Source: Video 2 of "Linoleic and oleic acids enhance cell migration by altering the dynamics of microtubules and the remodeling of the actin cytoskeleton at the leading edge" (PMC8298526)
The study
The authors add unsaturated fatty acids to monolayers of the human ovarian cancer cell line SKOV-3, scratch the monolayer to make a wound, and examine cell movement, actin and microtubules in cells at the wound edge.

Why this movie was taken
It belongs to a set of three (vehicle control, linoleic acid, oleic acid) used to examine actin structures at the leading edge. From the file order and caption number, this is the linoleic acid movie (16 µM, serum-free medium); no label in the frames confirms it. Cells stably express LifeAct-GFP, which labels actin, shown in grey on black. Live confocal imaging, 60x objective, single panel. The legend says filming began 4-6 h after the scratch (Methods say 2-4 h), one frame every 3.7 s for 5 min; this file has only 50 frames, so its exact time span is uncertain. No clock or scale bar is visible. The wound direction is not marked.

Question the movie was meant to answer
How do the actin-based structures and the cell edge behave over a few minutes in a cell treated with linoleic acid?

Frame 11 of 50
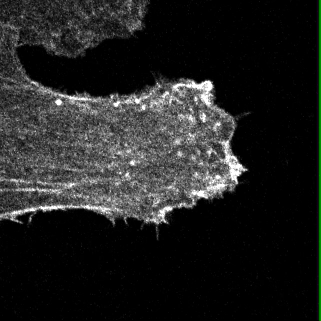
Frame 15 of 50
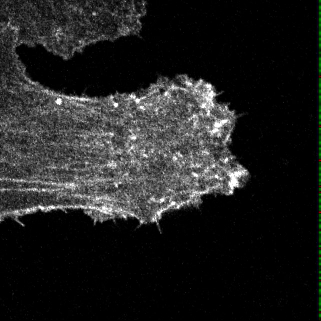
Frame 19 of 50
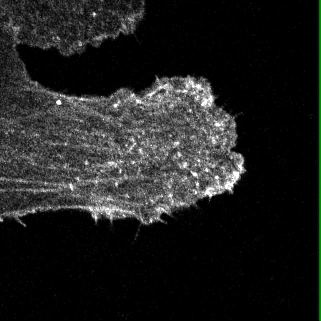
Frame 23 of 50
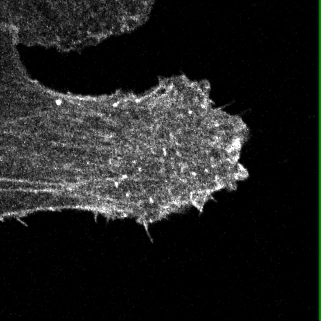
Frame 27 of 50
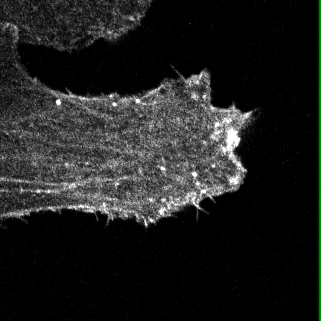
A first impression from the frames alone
A small actin-free hole stays in one place while the shoulder is rebuilt around it. A dark spot becomes clear around frame 10, near the base of the shoulder filopodium, and can be found in almost the same place in most later frames (12-20, 23-26, 33-40, 47-50), although it narrows at times. Sheets outside it spread and withdraw, so it moves with neither the edge nor retrograde flow. The short bundle runs from it to a similarly stationary bright punctum, so the fixed boundary may have two fixed ends. Inference: it could be a gap beside an adhesion, a perforation through the sheet, membrane draped over a bump or particle, or a trapped vesicle. A lipid droplet is also conceivable, since cells in general store added fatty acids as droplets and these exclude LifeAct.

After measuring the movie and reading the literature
A fixed dark spot in a moving edge
In one cell of one movie, a dark spot about 0.6 micrometres wide that lacks the actin label stays in one place while actin nearby drifts inward and the sheet outside it spreads and withdraws; whether it is a hole, a trapped droplet or vesicle, or an object under the cell could not be tested.

What the spot is could not be tested: the movie has one actin label in one plane, with no membrane, lipid, adhesion or depth information. What can be said concerns one spot in one cell.

That cell, a migrating SKOV-3 cell, extends an arm whose upper shoulder grows and loses a thin actin sheet. Just inside the shoulder is a compact spot without LifeAct signal, about 0.6 µm across by the scale bar in the paper's Fig 4a. Over frames 10-50 its centre moves by less than half a pixel (SD). It is below 40% of its surroundings in 42 of 50 frames; the next best place in the same cell manages 6 and 400 random places at most 2. Actin 18 px away drifts inward at roughly half to three quarters of a pixel per frame while the hole shows none; a planted drift was recovered at all but the shortest lag. So it does not ride the flow.

The first reader's account needs two corrections. The spot does not first open at frame 10: a weaker one is there in frames 1-3, fills in frame 4 and deepens again by frame 12. And the edge does not always withdraw to it: two of four withdrawals reach 7-8 px from it, two turn back at 12-13 px.

A filopodium is rooted beside the spot at first, and later a short bundle runs from there to another stationary punctum. My best reading, about 40%, is a gap or perforation beside an anchored root and bundle. Against it, the actin rim is incomplete, a simple void fits poorly, and darkness barely follows edge extension. A trapped droplet or vesicle, or an object under the cell, each remain about a quarter likely.

Neither other movie (0 of 2) has an enclosed spot this persistent. By a looser test that does not require enclosure, dark places in the control last up to 30 frames, so persistence alone is not special. With one cell per condition nothing can be said about linoleic acid.

The paper prints the spot in Fig 4a and a larger dark spot in an oleic acid still in Suppl. Fig S2b, without comment. The nearest opened paper, PMC4167701, describes filopodium adhesions beside cycling lamellipodia with edge-parallel actin fibres; transcellular holes are known in endothelium (PMC5490010). What is left as new is one small, long-lived spot in one cell. Interest is low to modest.

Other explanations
1. Trapped lipid droplet, vacuole or other actin-excluding organelle (about 27%). For: fatty-acid treatment; SKOV-3 is droplet-rich (PMC9133486); plausible size; one unremarked larger dark spot in an OA still (Suppl. Fig S2b). Against: only one such spot in this cell and none as persistent in the OA movie; very still; the frame 4 filling needs actin over or under it. Untested. 
2. Lamella draped over or indented by a particle or glass defect (about 25%). For: fixed to about 0.05 µm; returns to the same place after filling. Against: no direct evidence of a particle. Untested. 
3. Successive separate gaps at one place (about 5%): one early closure and reopening is possible; from frame 8 the void is continuous. 
4. Noise, ordinary mesh gap or display artefact (below 3%): 42 frames against 2 for 400 random positions and 6 for the next best place in the cell. Gaps between bundles in the control do last up to 30 frames by the looser test, so persistence alone is less unusual than compact, enclosed persistence.

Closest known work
Nearest: PMC4167701 (opened, passages): filopodium shaft adhesions beside cycling lamellipodia, with circumferential actin fibres. Same: filopodium root, cycling sheet, edge-parallel bundle. Differs: fibroblasts, integrin marker, no hole described in the passages read. Left as new: only the small long-lived actin-free spot at such a site, in one cell. 
PMC5490010 (opened, passages): toxin-induced transcellular tunnels in endothelium with a LifeAct-labelled actin cable; much larger (limit about 10 µm) with a ring; here 0.6 µm and no complete ring. 
PMC8185649 (opened, passages): WAVE complex and healing of transcellular holes; different cells. 
PMC2910478 (opened, passages): filopodia turning into arcs; no hole. 
PMC9133486 (opened, passages): SKOV-3 droplets; no LifeAct voids. 
PMC2535565 (search result only): adhesions and actin flow.

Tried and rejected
Noise or mesh gap: rejected. First opening at frame 10: rejected, the spot is present earlier and filled in frame 4. First flow measurement returned zero everywhere, even at the moving edge, so it was discarded and repeated with static background removed and a planted drift. Edge always withdrawing to the hole: rejected, 2 of 4. Link of darkness to edge extension: weak, r=0.24. Pooled early-frame minima: uninformative, on the window border. Uniqueness by the looser test: not supported, control reaches 30 frames. Filopodium-width blur estimates: mostly poor. Fatty-acid effect: not testable, one cell per condition. Literature searches on holes in lamellae: no direct match among the results returned.

